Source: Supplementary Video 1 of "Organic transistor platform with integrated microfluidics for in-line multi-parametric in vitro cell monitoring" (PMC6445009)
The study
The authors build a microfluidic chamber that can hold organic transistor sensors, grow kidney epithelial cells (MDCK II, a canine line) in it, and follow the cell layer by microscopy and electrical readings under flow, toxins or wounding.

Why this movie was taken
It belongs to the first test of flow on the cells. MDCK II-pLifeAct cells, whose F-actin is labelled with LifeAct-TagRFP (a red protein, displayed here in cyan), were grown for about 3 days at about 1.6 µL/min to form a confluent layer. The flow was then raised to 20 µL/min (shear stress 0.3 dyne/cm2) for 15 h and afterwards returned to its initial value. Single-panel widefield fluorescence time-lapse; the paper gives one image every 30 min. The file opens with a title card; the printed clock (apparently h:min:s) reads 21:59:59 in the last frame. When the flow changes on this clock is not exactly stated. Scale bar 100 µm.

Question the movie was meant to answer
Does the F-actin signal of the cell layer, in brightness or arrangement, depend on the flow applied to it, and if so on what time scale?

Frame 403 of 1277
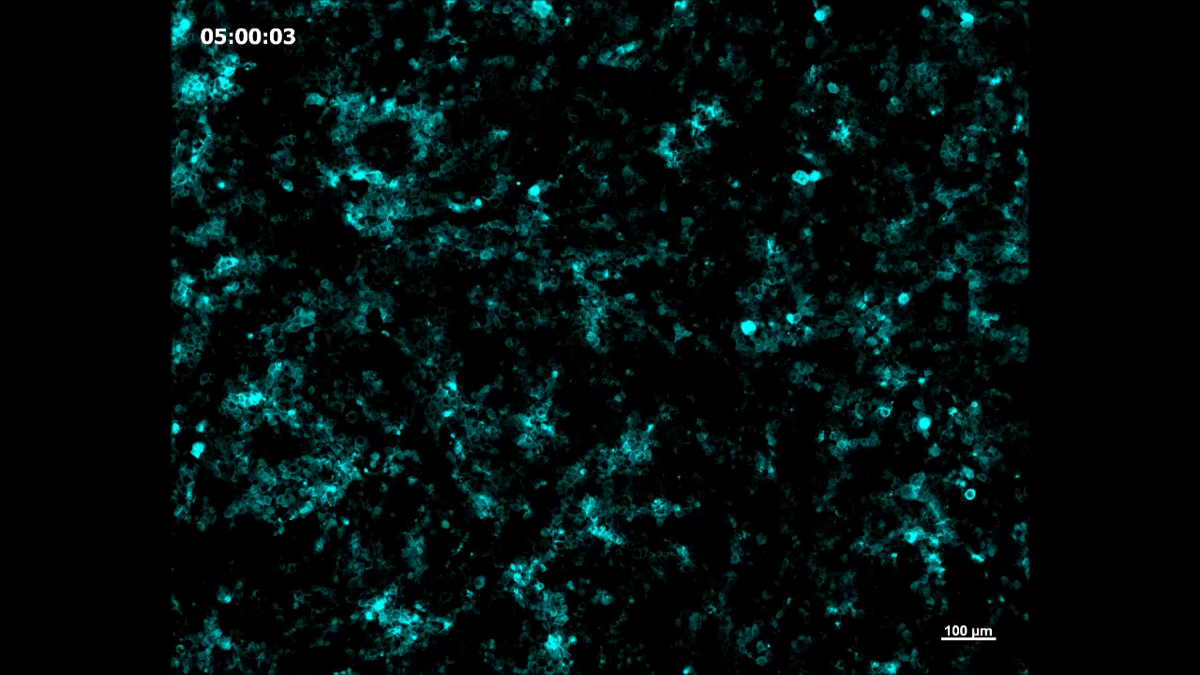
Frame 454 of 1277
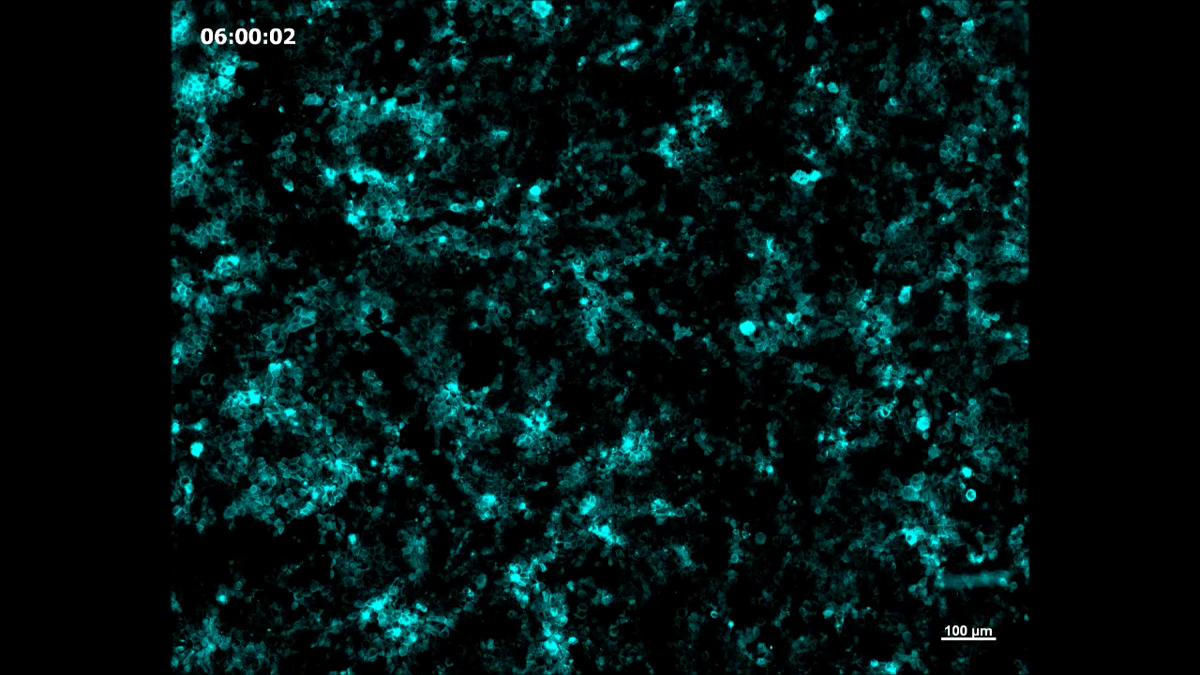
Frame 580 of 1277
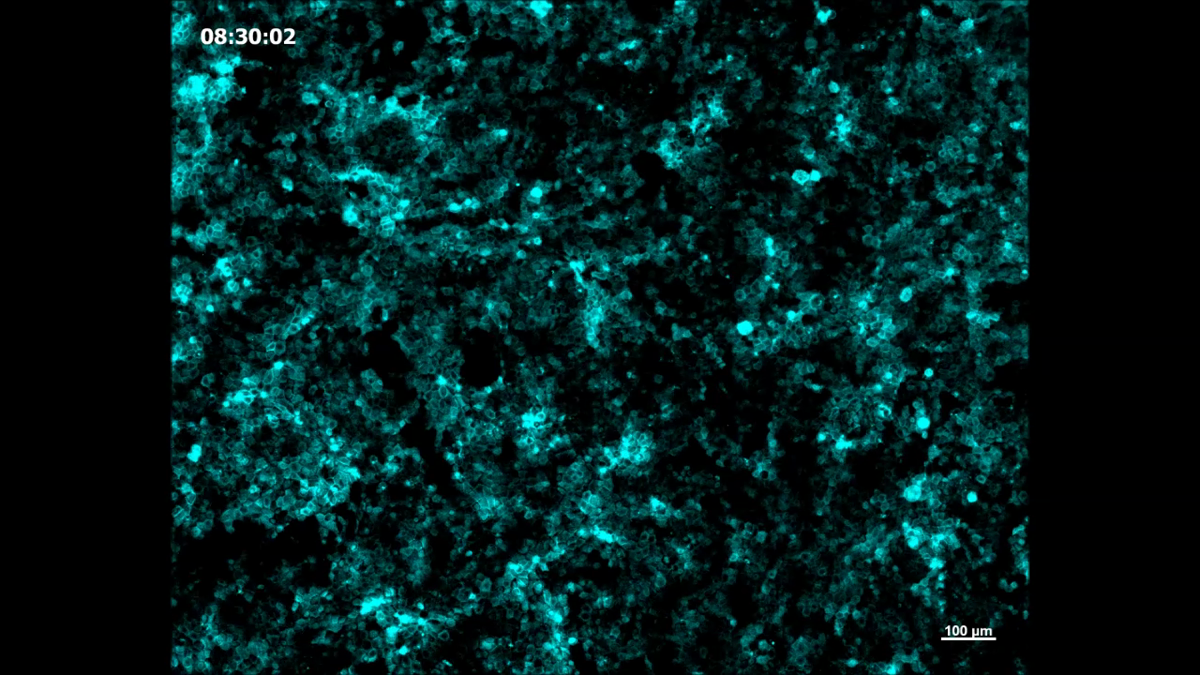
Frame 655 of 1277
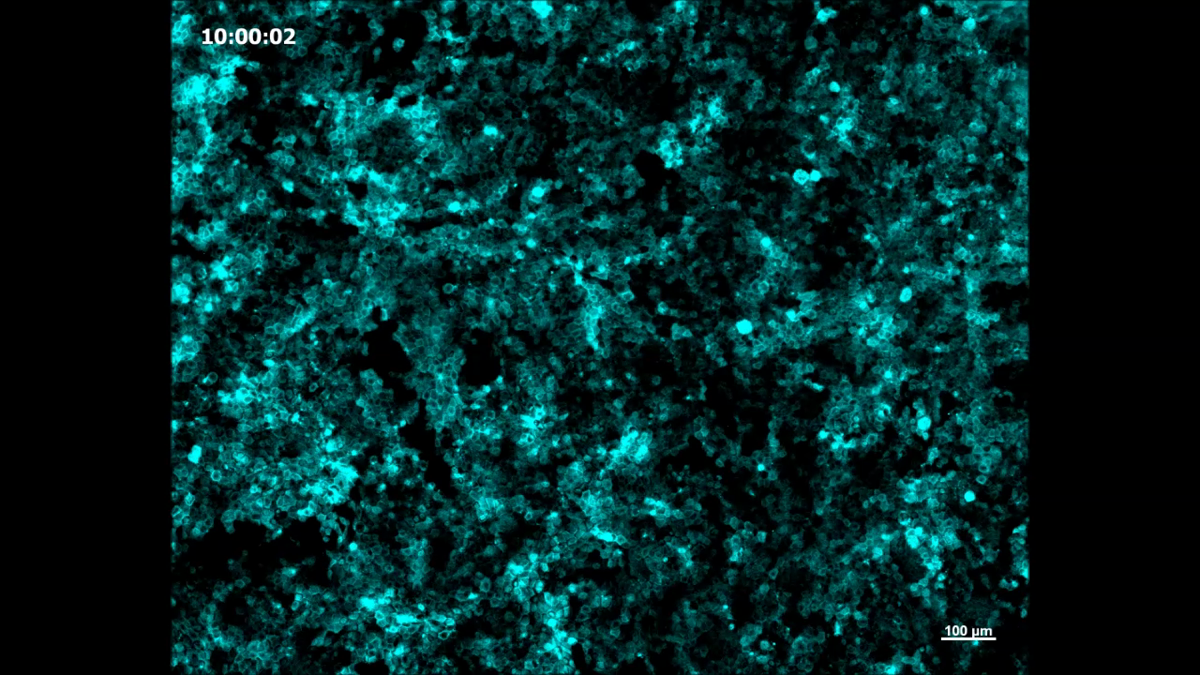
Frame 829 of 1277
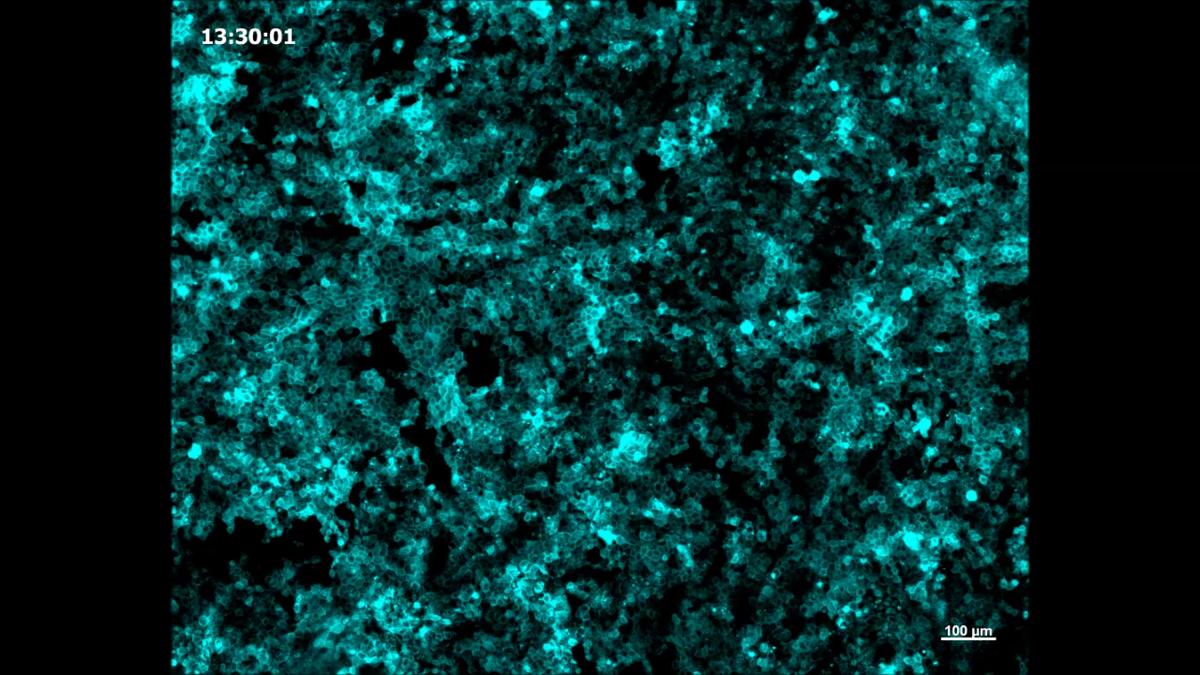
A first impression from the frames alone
The fall is not the rise run backwards: the layer leaves by a different F-actin pattern (hysteresis). Seen: during the rise (about 4:00-6:00) LifeAct-TagRFP sits in compact, filled clusters with bright interiors, separated by nearly black cells. During the fall (20:30-21:00), when much of the gain has gone, the layer shows thin, crisp outlines, broken border segments and small spots spread over more of the field. The strongest clusters have lost their filling. Inference: a lamp, exposure or bleaching change that only scaled brightness would give matching patterns at matching brightness, so something else changed. Cells may have kept a junctional actin network built under high flow while losing an apical or cytoplasmic pool, or the focal plane or cell height may differ between the two limbs. The summary describes the fall as mirroring the rise; this path difference is a separate point.

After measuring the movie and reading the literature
Actin pattern sharper as flow-induced glow fades
At equal overall brightness, a kidney cell layer in one film shows sharper outlines and a more even spread of actin signal while its flow-induced glow is fading than while it was rising, but the sharpening equals removing a blur of about 2 micrometres, so focus or cell height has not been separated from a real change in actin.

The cause cannot be decided from this film: there is one field, one flow cycle, no optical sections and no time-matched control images. What can be decided is whether the pattern differs, and it does.

The layer brightens under high flow and dims after flow is lowered. At nearly equal displayed brightness (5:00 and 21:00) the later image is sharper in 92 of 92 tiles, and in 63 of 63 when tiles are matched in brightness; two other pairs agree. Sharpness falls during the first hours of flow, creeps up from about 13:00, and climbs quickly from the flow drop near 16:00. Signal is shared by more cells later, 714 against 422 above a fixed level, although bright patches stay largely in place (r=0.87). The claim that cells lost their filling is weaker: at equal cell brightness core/border is only modestly lower, and one measure shows no difference.

A pure gain change is excluded, and an offset does not reach the later sharpness. The first reader's inference that something besides brightness changed therefore holds.

Most of the sharpening could be optical. A blur of about 1.1 pixels, or 2 µm, makes the late layer as soft as the early one, with no trend across the field, and slightly less blur reproduces its core/border ratios. Cells are taller under flow, so a layer that flattens or moves relative to the focus would do this. Several results count against that account. Bright objects sharpen less than the layer: a 1-pixel blur makes 20 of 25 too soft. Blur does not spread signal over more cells. In a separate recording, capacitance, which the authors relate to cell height and microvilli, stays raised after flow stops, which argues against rapid flattening.

The alternative, that cells keep a junctional network built under flow while losing interior or apical actin, gains from the resistance that also stays raised. It is not shown, because the same pixel numbers fit loss of haze. Longer culture time is a third possibility. I give optical causes about 50%, real actin change about 30%.

The paper plots mean intensity for both limbs and prints 5:00 and 20:00 panels without comparing them. The repeated-cycle figure has no images, and the other four movies have no flow cycle. The nearest study opened describes actin in MDCK cells as reversible after flow stops. The path difference was not found in print, but it should not be called hysteresis of actin before confocal stacks are taken through both limbs.

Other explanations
1. True actin redistribution (about 30%): interior or apical actin lost, junctional actin kept. For: cell layer resistance remains about 1.2-1.7-fold and capacitance about 1.2-fold after flow stops (Fig 3a); ZO-1 is stronger at borders with flow (Fig 3b, a check, n=10); core falls more than border from 16:00 to 21:00 (62.0 to 31.8; 110.2 to 89.8; cells selected in each frame, n=726 and 147); blur does not explain spread. Against: the same numbers fit haze removal; loss of filling is modest; no optical sectioning; Fig 3b F-actin images are not after flow return.
2. Elapsed time (about 15%): 16 more hours of culture; more cells join the signal during the rise. Not controlled: the Fig 2a control reports mean intensity only. Against: sharpening speeds up at the flow drop.
3. Gain, lamp or display scaling alone (under 5%): scaling frame 955 to the mean of 1204 leaves fine/cell at 0.715, subtracting an offset gives 0.79-0.82, against 0.95. Caution: black level is clipped (46% of pixels near zero at 403), and the peak minus an offset does reproduce the rise statistics (430 cells, CV 0.95).
4. Bleaching: not tested directly; loss begins at the flow drop and texture changes, so unlikely alone.
5. Stage jump at 19:00-21:00: sharpening starts 2.5-3 h earlier and is smooth across it.

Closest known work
Nearest: PMC3446919 (opened). MDCK cells, 0.74 dyn/cm2 for 3 h, then stopped. Same: cell line, live actin-associated marker, flow on and off; actin goes to the periphery under flow and parallel bundles return after stop, described as reversible over hours. Differs: analysis within cells over minutes to hours, no brightness-matched comparison of the two limbs. Left as new here: a sharper, more evenly spread pattern on the way down at matched brightness, cause unknown.
PMC10616263 (opened): collecting duct cells under flow, phalloidin per cell and at junctions; fixed end points, no return of flow.
PMC6962367 (opened): kidney cell size decreases under flow over days; no actin limb comparison.
PMC4493045 (not opened, abstract opening only): junctions in human tubular cells under flow.
All 10 searches were used; none returned this path difference. Only openly licensed papers were searchable.

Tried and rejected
Following the same cells across the flow drop: labels from 17:30 (n=661) give border minus core rising from 31.5 to 45; labels from 16:00 (n=726) give it falling from 48.1 to 25.8. The result follows the labelling frame, so discarded. Two rounded objects as focus markers: saturated and changing shape; replaced by 25 objects. One frame as a blurred copy of another: modest gain only (r 0.808 to 0.852 for 16:00 from 17:00). Coarse gain/offset fit to the peak: slope 0.69, offset -26 at 5:00; 0.59, -17 at 21:00; clipping makes offsets unreliable. Corrected from my first draft: a flattening layer was favoured too strongly before Fig 3a was opened.

